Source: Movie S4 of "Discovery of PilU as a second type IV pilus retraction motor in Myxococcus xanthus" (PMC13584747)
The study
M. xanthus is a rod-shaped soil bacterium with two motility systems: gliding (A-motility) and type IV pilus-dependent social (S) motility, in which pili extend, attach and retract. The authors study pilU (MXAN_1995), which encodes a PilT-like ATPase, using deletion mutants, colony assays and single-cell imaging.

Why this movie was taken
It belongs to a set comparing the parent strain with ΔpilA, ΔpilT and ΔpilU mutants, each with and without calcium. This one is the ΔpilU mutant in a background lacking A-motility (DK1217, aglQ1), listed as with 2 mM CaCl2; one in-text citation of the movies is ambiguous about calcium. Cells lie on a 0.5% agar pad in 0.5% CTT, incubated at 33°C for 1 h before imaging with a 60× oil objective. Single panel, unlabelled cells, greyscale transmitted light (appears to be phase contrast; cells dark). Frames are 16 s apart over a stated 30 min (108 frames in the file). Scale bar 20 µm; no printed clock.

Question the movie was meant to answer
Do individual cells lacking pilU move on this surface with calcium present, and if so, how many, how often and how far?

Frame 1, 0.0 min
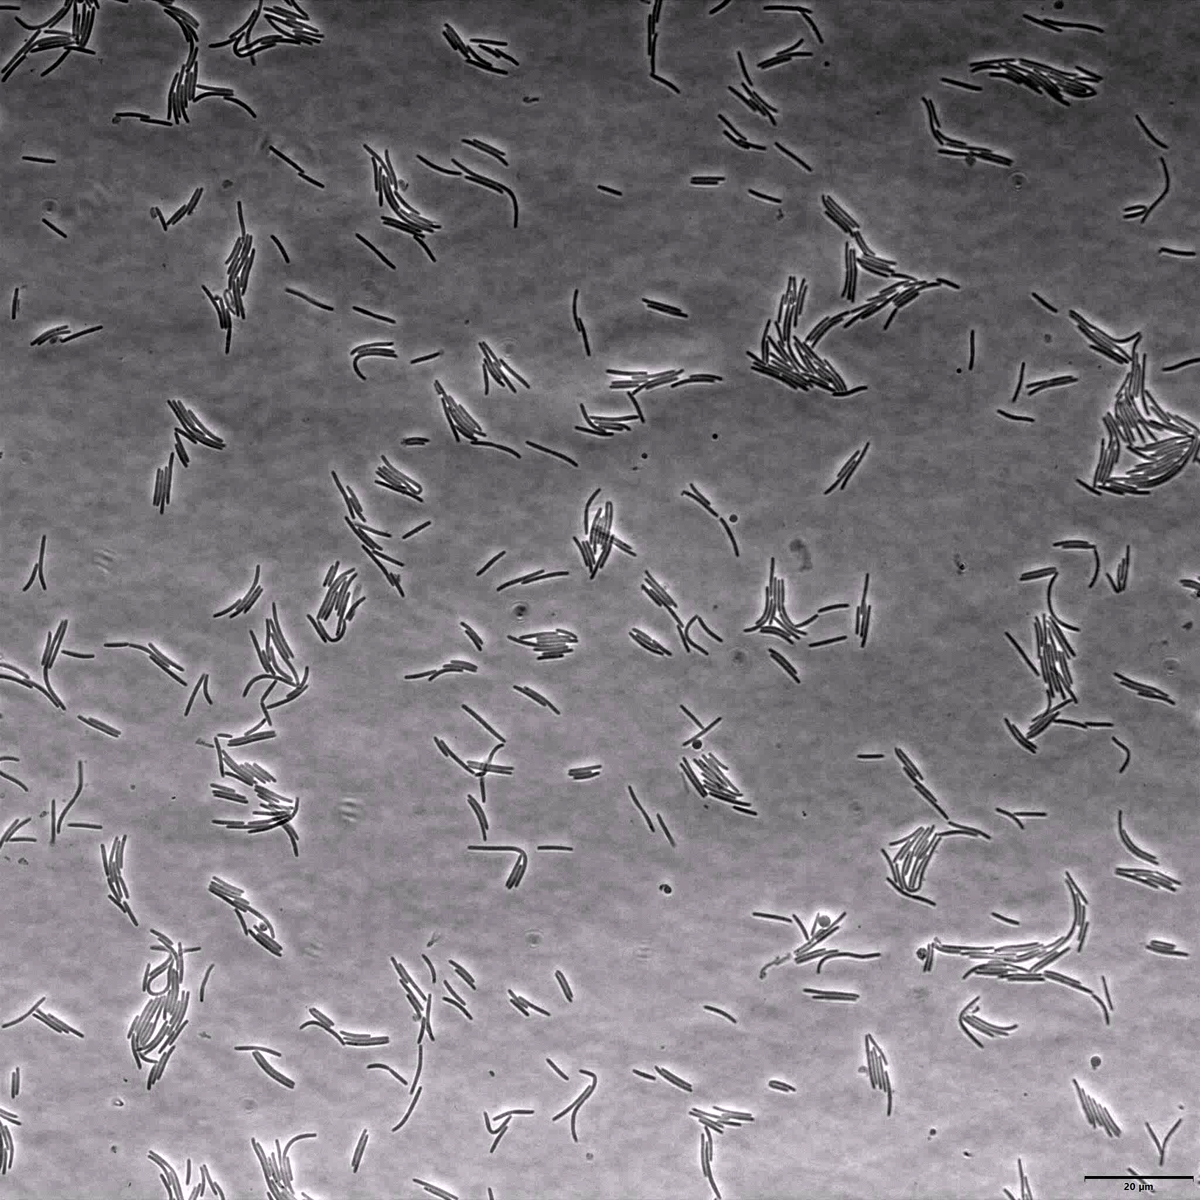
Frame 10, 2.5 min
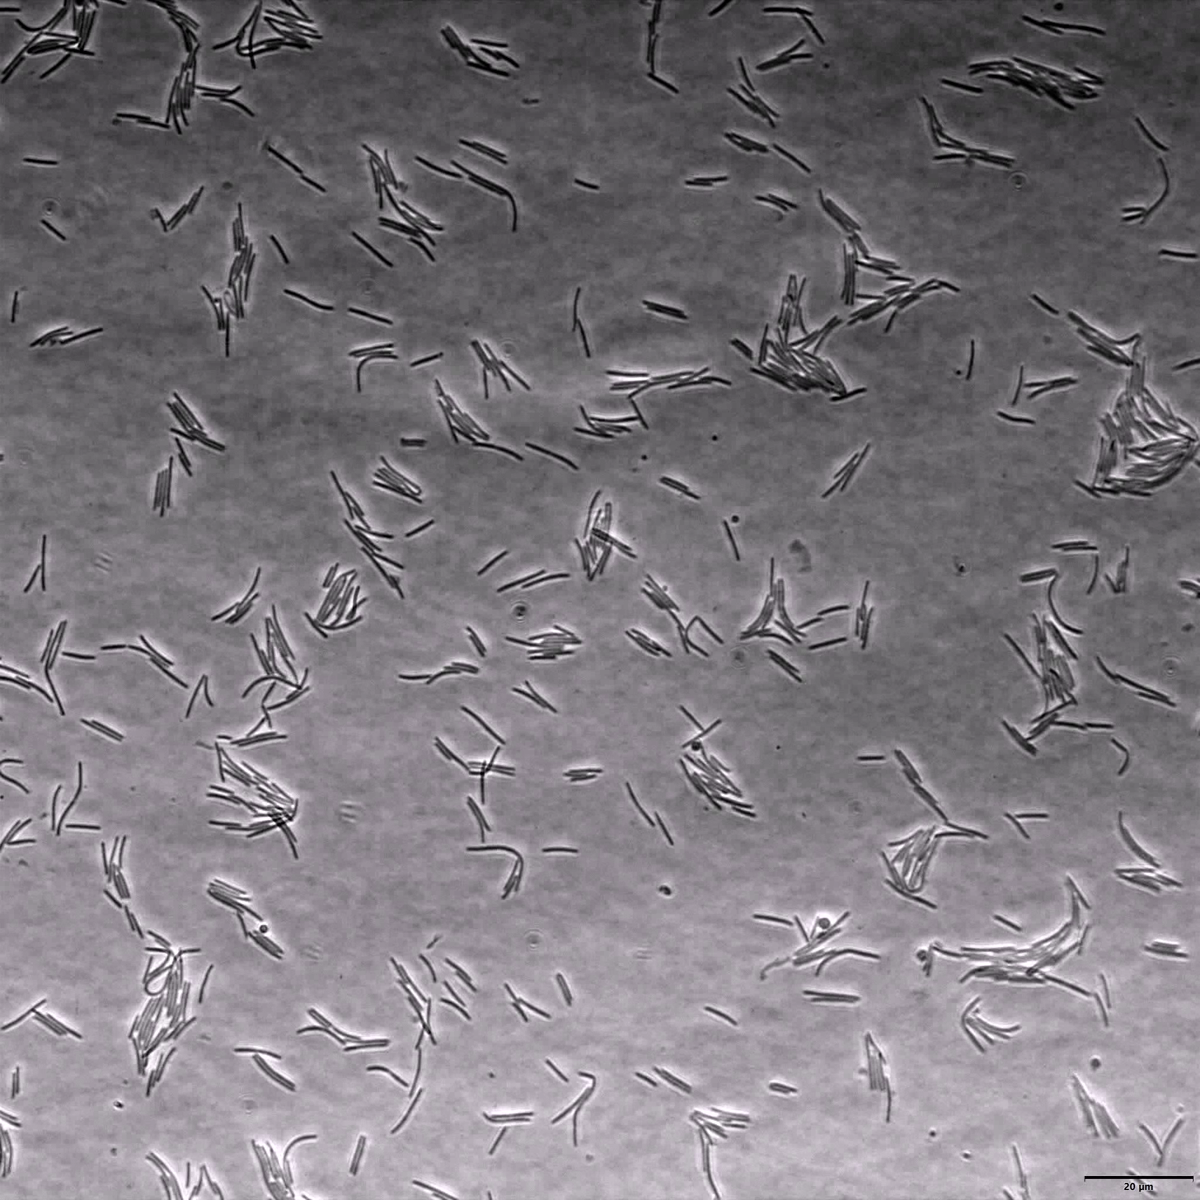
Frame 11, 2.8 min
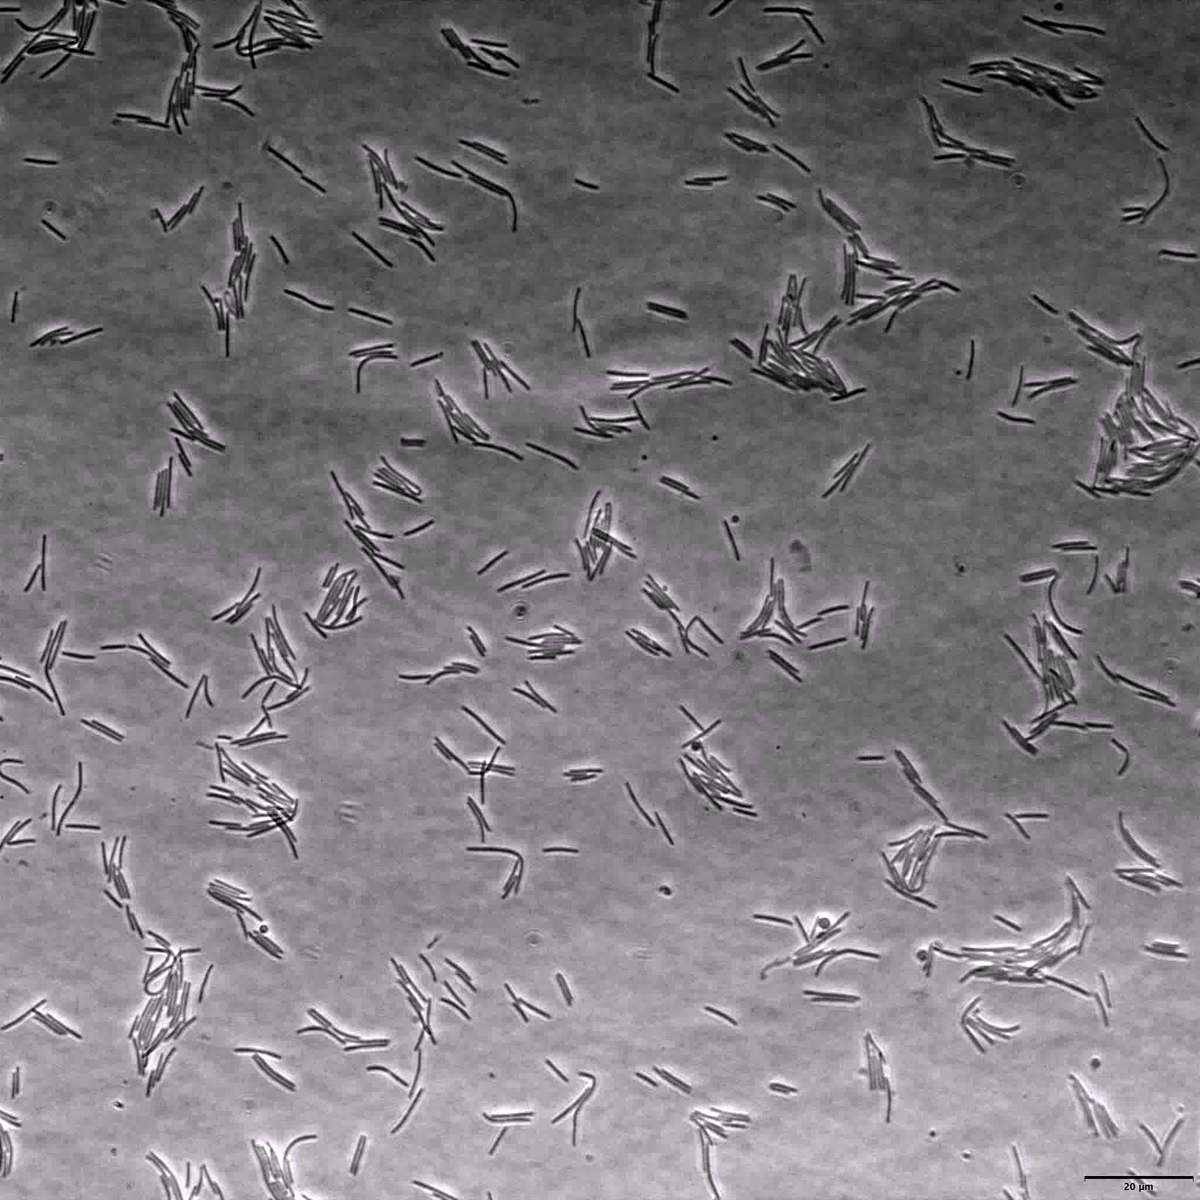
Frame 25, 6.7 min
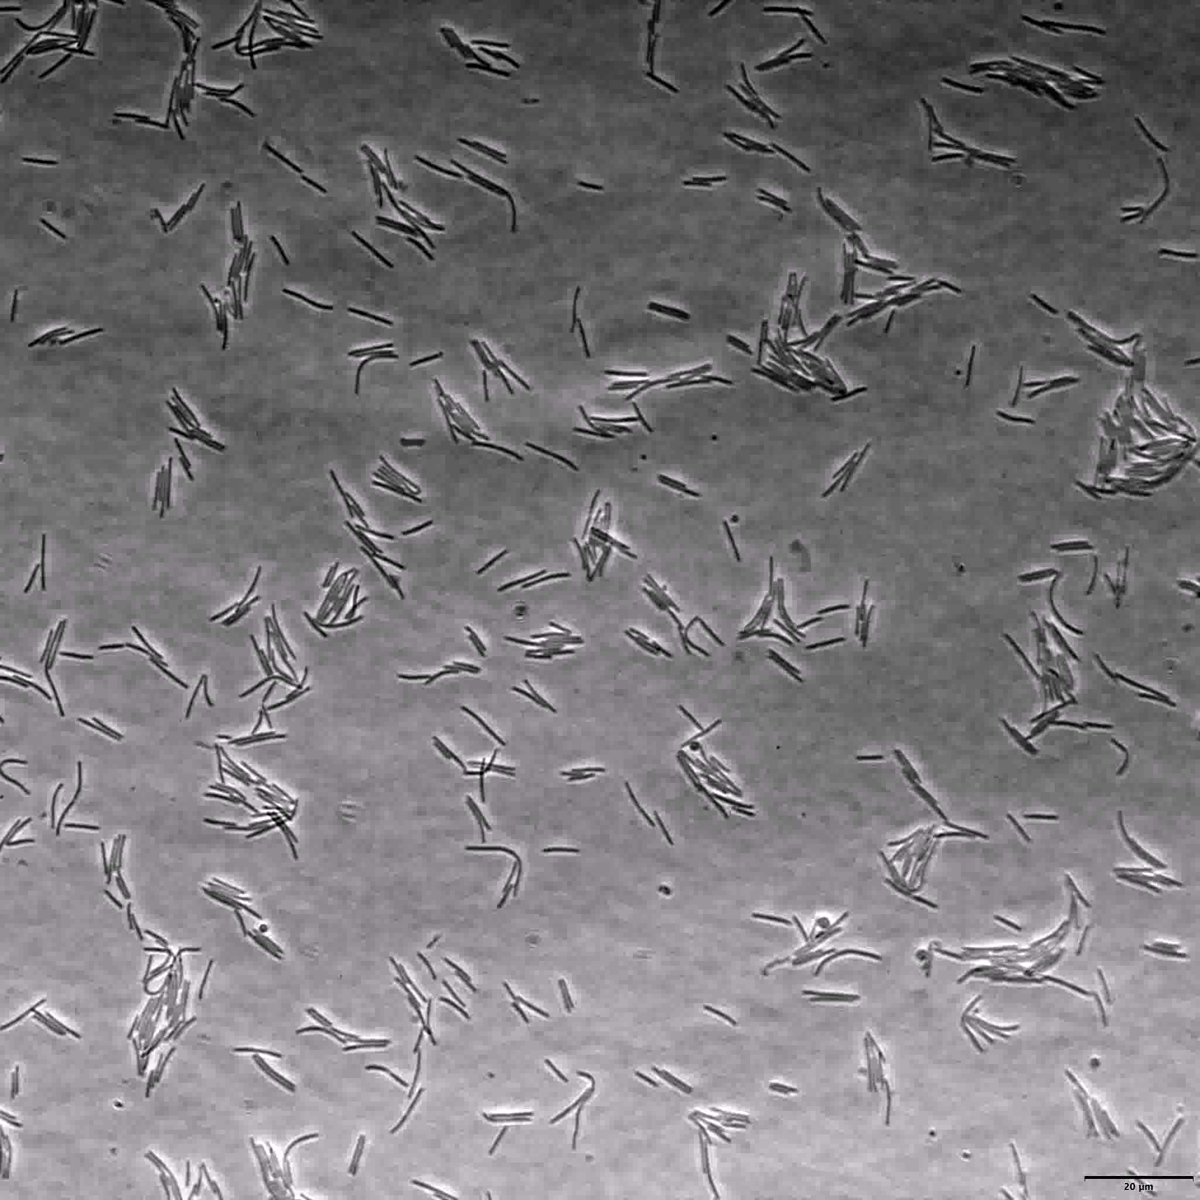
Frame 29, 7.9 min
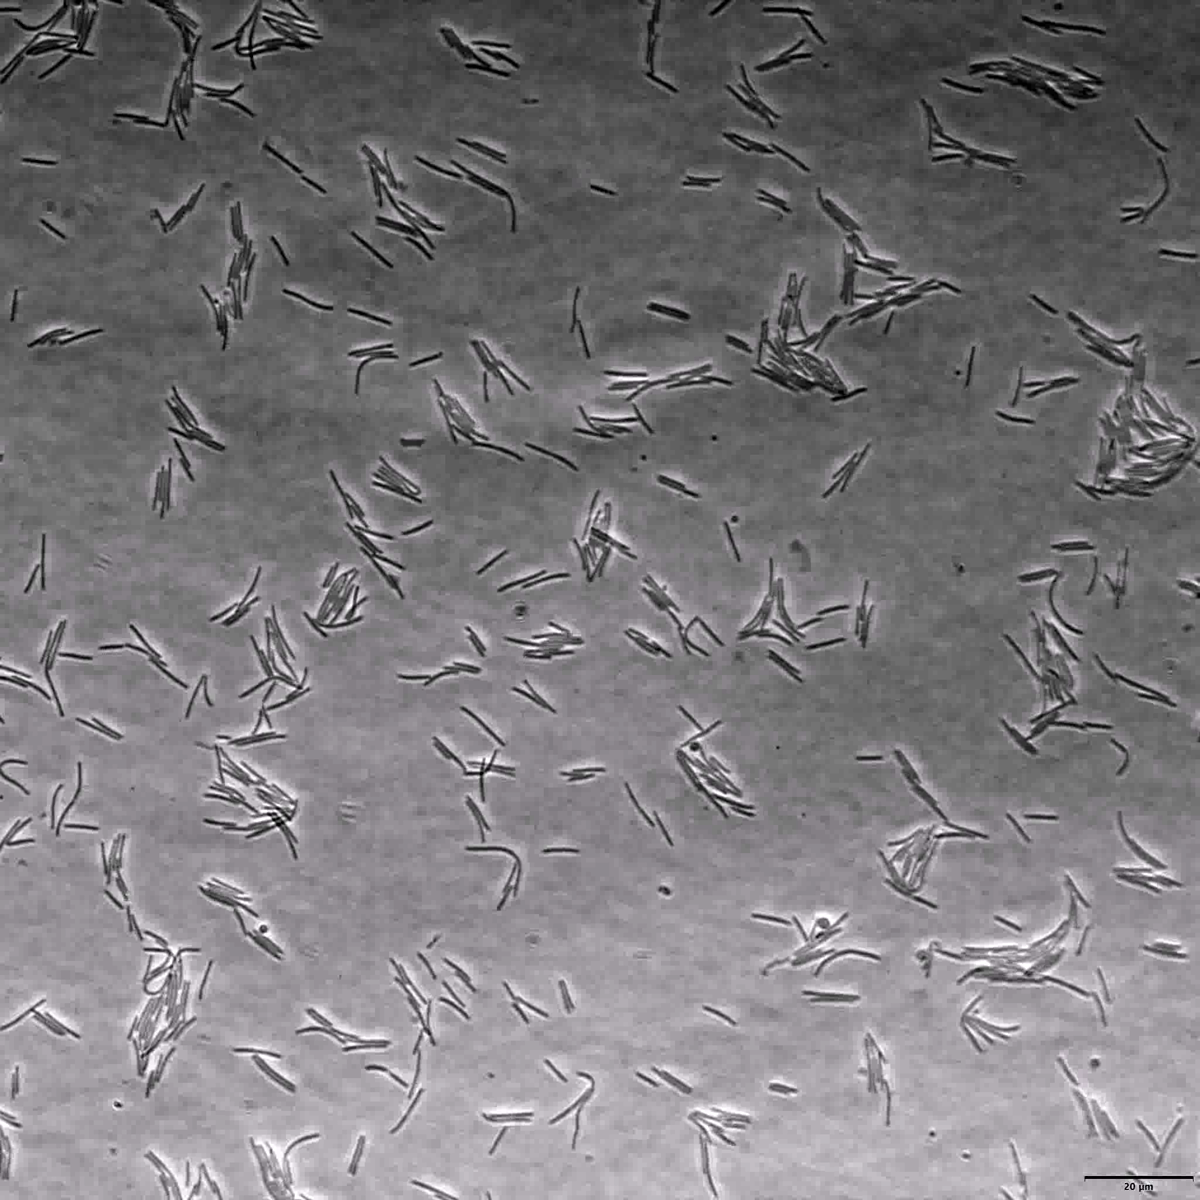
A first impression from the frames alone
Loss of PilU leaves very unequal activity: a few cells travel body lengths while most are static. Seen and counted in the earlier notes: of about 20 isolated rods or small pairs, about six ended more than 1 µm away and three more than 2 µm, while two isolated rods covered 10 µm or more. Most others stayed put. Inference: a uniform slowing would give modest displacement in most cells. The pattern suggests a threshold, with only occasional pulls beating adhesion, or cells differing in pilus number or PilT activity. The sample is small and from one pad.

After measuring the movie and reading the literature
Without PilU, few bacteria creep; most stay put
In one movie of Myxococcus bacteria missing the pilus motor protein PilU, 19 of 65 tracked single cells or small pairs were seen to creep more than 1 µm in half an hour (about a third after allowing for lost tracks) while the rest barely moved, as the paper broadly reports; why some move is untested.

What could not be tested comes first. The reader proposed a force threshold or cells differing in pilus number or PilT activity. Unlabelled images of one pad show neither, and the longest-lived version of that idea, cells that stay active, failed in the second PilU-less movie.

Myxococcus cells pull themselves over a surface by retracting type IV pili. In the movie of cells lacking the accessory retraction motor PilU, the unequal movement is real. Of 65 isolated rods and pairs, 19 were seen to move more than 1 µm, 12 more than 2 µm and 3 more than 5 µm; allowing for lost tracks, 36%, 26% and 7%. The same code found 0 of 74 pilus-less cells, 1 of 87 PilT-less cells and 94 of 106 parent cells beyond 1 µm. Growth and drift do not explain it. The travelling was overstated: one rod, not two, covered 10 µm or more, and only one or two moved a body length.

Against uniform slowing, the parent's movements scaled down miss the largest moves, while rare normal-strength bouts overestimate how fast active cells go. The mutant is active in 3% of minutes against 46%, at 0.8 against 1.8 µm per minute. But the bulk of its displacements does fit a scaled parent, and the tail rests on few cells.

Activity is shared more unevenly than chance in both PilU-less movies. In the main movie the early movers tended to move later (rho 0.48), yet only 5 of 46 crossed the active threshold in both halves; in the second movie the correlation was 0.18 and 1 of 29 did so. In the main movie active cells also lay near each other and toward one edge (P=0.03 and 0.05), so local surface is as good a candidate as cell state; closeness to other cells is not. The parent is unequal too, and two classes are not established.

The source paper already reports an immobile majority and about 10% moving, explained by weak retraction. The nearest outside result is the halved retraction rate and force in V. cholerae pilU mutants. What remains is a rarer-and-slower breakdown from one or two pads. Fig. 6 could not be opened; its legend describes counts of moving cells.

Two cautions: by these measures the PilU-less movies with and without calcium differ little (36% against 41% beyond 1 µm), unlike the stated 10% against 55%, though one pad each cannot refute three replicates. The parent movie's printed clock runs 43.6 minutes, not 30, so frames must not be matched between movies.

Overall: observation confirmed, main pattern published, cause untested.

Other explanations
1. Local surface or pad differences rather than cell identity, about 20% as the main cause. For: spatial clustering and a top-bottom trend in S4. Against: neither in S8 (P=0.44 and 0.30; y trend p=0.95). Closeness to other cells does not explain it: rho 0.11, p=0.47 in S4; -0.18, p=0.36 in S8. It could also underlie the favoured reading.
2. Equal cells, random rare bouts, about 15%. For: S8 persistence null; only 5/46 active in both halves in S4. Against: over-dispersion P<0.001 (S4), P=0.0015 (S8).
3. Uniform slowing alone, about 5%: bulk fits, tail does not.
4. Two fixed classes, one near-normal, about 4%: active speed under half the parent's; mixture support inconsistent.
5. Drift, growth, division or tracking swaps, about 1%: ΔpilA 0/74, ΔpilT 1/87; top mover followed by eye.
Selection bias: moving cells are lost on contact. A whole-field measure agrees on the ranking of strains (cell pixels outside the first footprint at 29 min: S4 16%, S8 10%, S1 48%, S5 35%, S2 0.7%, S3 2.2%).

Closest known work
Nearest, PMC13584747 (opened): same movie, reports the immobile majority and small moving minority. Left over: displacement and speed numbers, the rarer-and-slower breakdown, and uneven sharing between cells, from one or two pads.
PMC6821130 (opened in part): V. cholerae ΔpilU retraction rate and force each about 2-fold lower; forces >12 pN rare. Same direction; measures pili on micropillars, not cells on agar.
PMC4731782 (opened in part): M. xanthus single-cell pilus-driven speed distributions in methylcellulose; EPS-minus cells bimodal in speed. Same kind of heterogeneity; other mutant and setting.
PMC6762196 and PMC12607626 (abstract openings only): PilU as PilT-dependent retraction ATPase; P. aeruginosa pilU mutants do not twitch but still retract pili.

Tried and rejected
First registration script gave no output; rewritten. An import failed. Gaussian mixtures gave no consistent number of classes. Pooled-window KS p-values are not used because windows within a cell are not independent. Body length (rho -0.23) and gap to other cells do not explain activity. My earlier claim that activity persists in particular cells for at least 15 min is withdrawn: weak in S4, null in S8, and confounded with position. S6 and S7 not opened (five-movie limit). Fig. 6 could not be opened.

